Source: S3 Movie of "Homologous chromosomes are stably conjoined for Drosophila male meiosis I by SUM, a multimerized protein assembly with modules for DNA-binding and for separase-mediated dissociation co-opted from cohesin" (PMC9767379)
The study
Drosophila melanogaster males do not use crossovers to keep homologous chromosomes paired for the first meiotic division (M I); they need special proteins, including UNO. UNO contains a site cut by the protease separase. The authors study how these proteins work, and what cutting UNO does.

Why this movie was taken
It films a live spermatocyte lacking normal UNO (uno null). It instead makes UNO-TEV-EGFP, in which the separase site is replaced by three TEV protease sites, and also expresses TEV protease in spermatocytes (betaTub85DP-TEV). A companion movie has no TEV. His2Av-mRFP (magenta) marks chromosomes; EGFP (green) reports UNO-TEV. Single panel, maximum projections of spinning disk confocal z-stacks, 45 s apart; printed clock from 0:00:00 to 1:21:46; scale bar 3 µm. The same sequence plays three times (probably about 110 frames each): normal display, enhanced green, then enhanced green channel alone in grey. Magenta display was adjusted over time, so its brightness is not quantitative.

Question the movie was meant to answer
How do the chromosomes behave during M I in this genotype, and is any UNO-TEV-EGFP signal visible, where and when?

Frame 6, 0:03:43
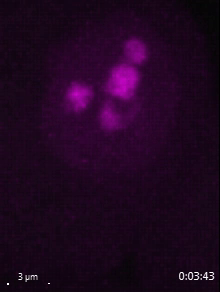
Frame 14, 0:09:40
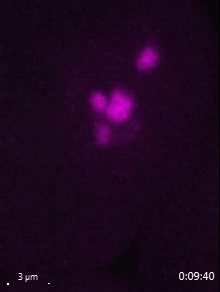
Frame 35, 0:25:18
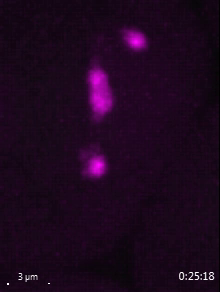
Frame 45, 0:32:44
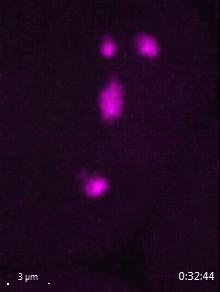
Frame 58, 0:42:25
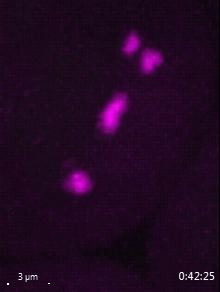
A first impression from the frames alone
The body that leaves the central mass may be the lateral chromosome passing through it, not a homolog splitting off. Frames: a small lateral mass joins the flank of the largest mass by about 0:20:50, and the combined body elongates. A similarly small body then slides out of the opposite end between about 0:26:47 and 0:29:01 and goes to the upper pole. The entering and leaving bodies look comparable in size, and what remains resembles the original large mass. Inference: one unit may have arrived, crossed and left, changing its attachment on the way. If so, this departure is not evidence of homologs separating, and the large mass stayed one unit until about 0:50. That changes how many conjunctions are inferred to be lost.

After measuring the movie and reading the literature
A small chromosome slides past a large pair
In the one fly sperm-precursor cell filmed here, a small chromosome body that joins the side of the largest chromosome mass most likely slides along it and leaves from the other end, so that this one departure is probably not the large mass splitting in two.

When the proteins that hold homologous chromosomes together fail in a fly spermatocyte, chromosomes that should travel as pairs wander the spindle alone. It is then tempting to read every small body leaving a large mass as a homolog breaking away. The first reader asked whether one such departure was a visitor leaving. In this single event in a single cell, it most likely was.

What cannot be tested comes first. No chromosome or kinetochore is labelled and the movie is a projection, so identity, path in depth and changed attachment remain open.

What is seen: the lateral body carried 14-15% of the chromatin signal and the large mass 44-45% before they merged. Afterwards the leaving body carried 12-13% and the large mass 41-42%. A second method and a second display copy agreed. Half of the large mass would have been about 21%. One brightness peak runs up the left flank and over the top. Tracking a body of fixed mass forward and backward gave the same path in all 15 frames. Merged signal did not dip, so 'sliding along the flank' describes it better than 'passing through'.

Some measurements weaken this. Both bodies are slightly lighter afterwards and the lower body heavier. A free fit could not partition the merged body. The large mass had a fuzzy upward protrusion beforehand, with brief extra peaks later. An equal-mass exchange keeps about one chance in ten.

The large mass stayed one unit until about 0:50, then split with anaphase. Early pole shares of about 55% and 44% fit equal halves; later ones do not, probably through edge effects, and direct segmentation of the halves was unequal. Its mass resembles an intact autosomal bivalent in the no-TEV cell, which is inference.

Across 3 other movies, no tracked repeat was obtained. S1 shows bodies joining and parting by eye. In S2 a small body joins the plate and none leaves before anaphase; in S4 a 24% mass is briefly separate and rejoins.

The paper shows this cell before and after in Fig 7D but not the transit, and scores only presence of univalents. The behaviour is known: mnm univalents make about seven excursions per kinetochore pair (PMC5957430), and in oocytes an X 'crawls along the top of the autosomes' (PMC2615114). What remains is a modest correction for one cell: this departure should not be counted as a bivalent separating. The paper's conclusion is unaffected.

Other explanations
1. B stays and an equal-sized piece of L (its fuzzy upper protrusion) leaves: about 0.10. For: the protrusion precedes arrival; brief third peaks in upper L. Against: no separate upper body forms before the B peak reaches the top; forward tracking of B does not remain lodged on L but ends on the leaving body. Not excluded, because two units could swap while touching within 45 s.
2. L splits and one homolog leaves: under 0.05. Half of L would be about 21%; the leaving body is 12-13% and L stays at 41-42%. B in with half of L out would leave about 36%, not seen.
3. B merely passes above or below L without contact: compatible with the track and leaves the conclusion unchanged.
4. Display or segmentation artefact: unlikely; two methods and two display copies agree.
Side note: B and C touch and rotate at frames 19-22; upper body 17.1% (frame 18) to 15.3% (22), lower 13.3% to 18.4%. They may have exchanged places before the merge; frames 23-42 are unaffected.

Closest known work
Nearest: PMC5957430 (opened): in mnm mutant Drosophila spermatocytes univalents make rapid jumps, on average seven excursions per kinetochore pair between polar and equatorial regions, against two in controls. Same cell type and behaviour; differs in genotype, and the passages read do not follow one body along another's flank.
PMC2615114 (opened): in Drosophila oocytes an achiasmate X 'crawls along the top of the autosomes and crosses the spindle midzone'. Same movement; differs in sex and spindle.
PMC7529252 (opened): uno mutants show independent saltatory univalent movements before settling near poles; there bivalents were all rapidly converted, whereas here one large mass appears to last.
PMC6538143 (opened): mnm(l) spermatocytes in which some bivalents separate prematurely.
CENP-E congression papers: titles and openings only.
Left as new: only this instance, one univalent-sized body transiting past one large mass in one TEV-cleavage cell.

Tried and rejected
Free-mass Gaussian partition of the merged body (B 7-27%) was unstable and is not used; the fixed-mass, two-direction version replaced it. It assumes one body of constant mass, so it tests continuity of path, not identity. Pole shares after frame 90 (up to 66.6% against 32.5%) disagree with an equal split but were set aside because the lower nucleus reaches the analysis-window edge. Frame 78 joined two bodies in one component. Anaphase halves of L segmented directly were unequal, 27.1% and 17.5% at frame 70, since the stretched middle falls to the upper half. Green was not used.

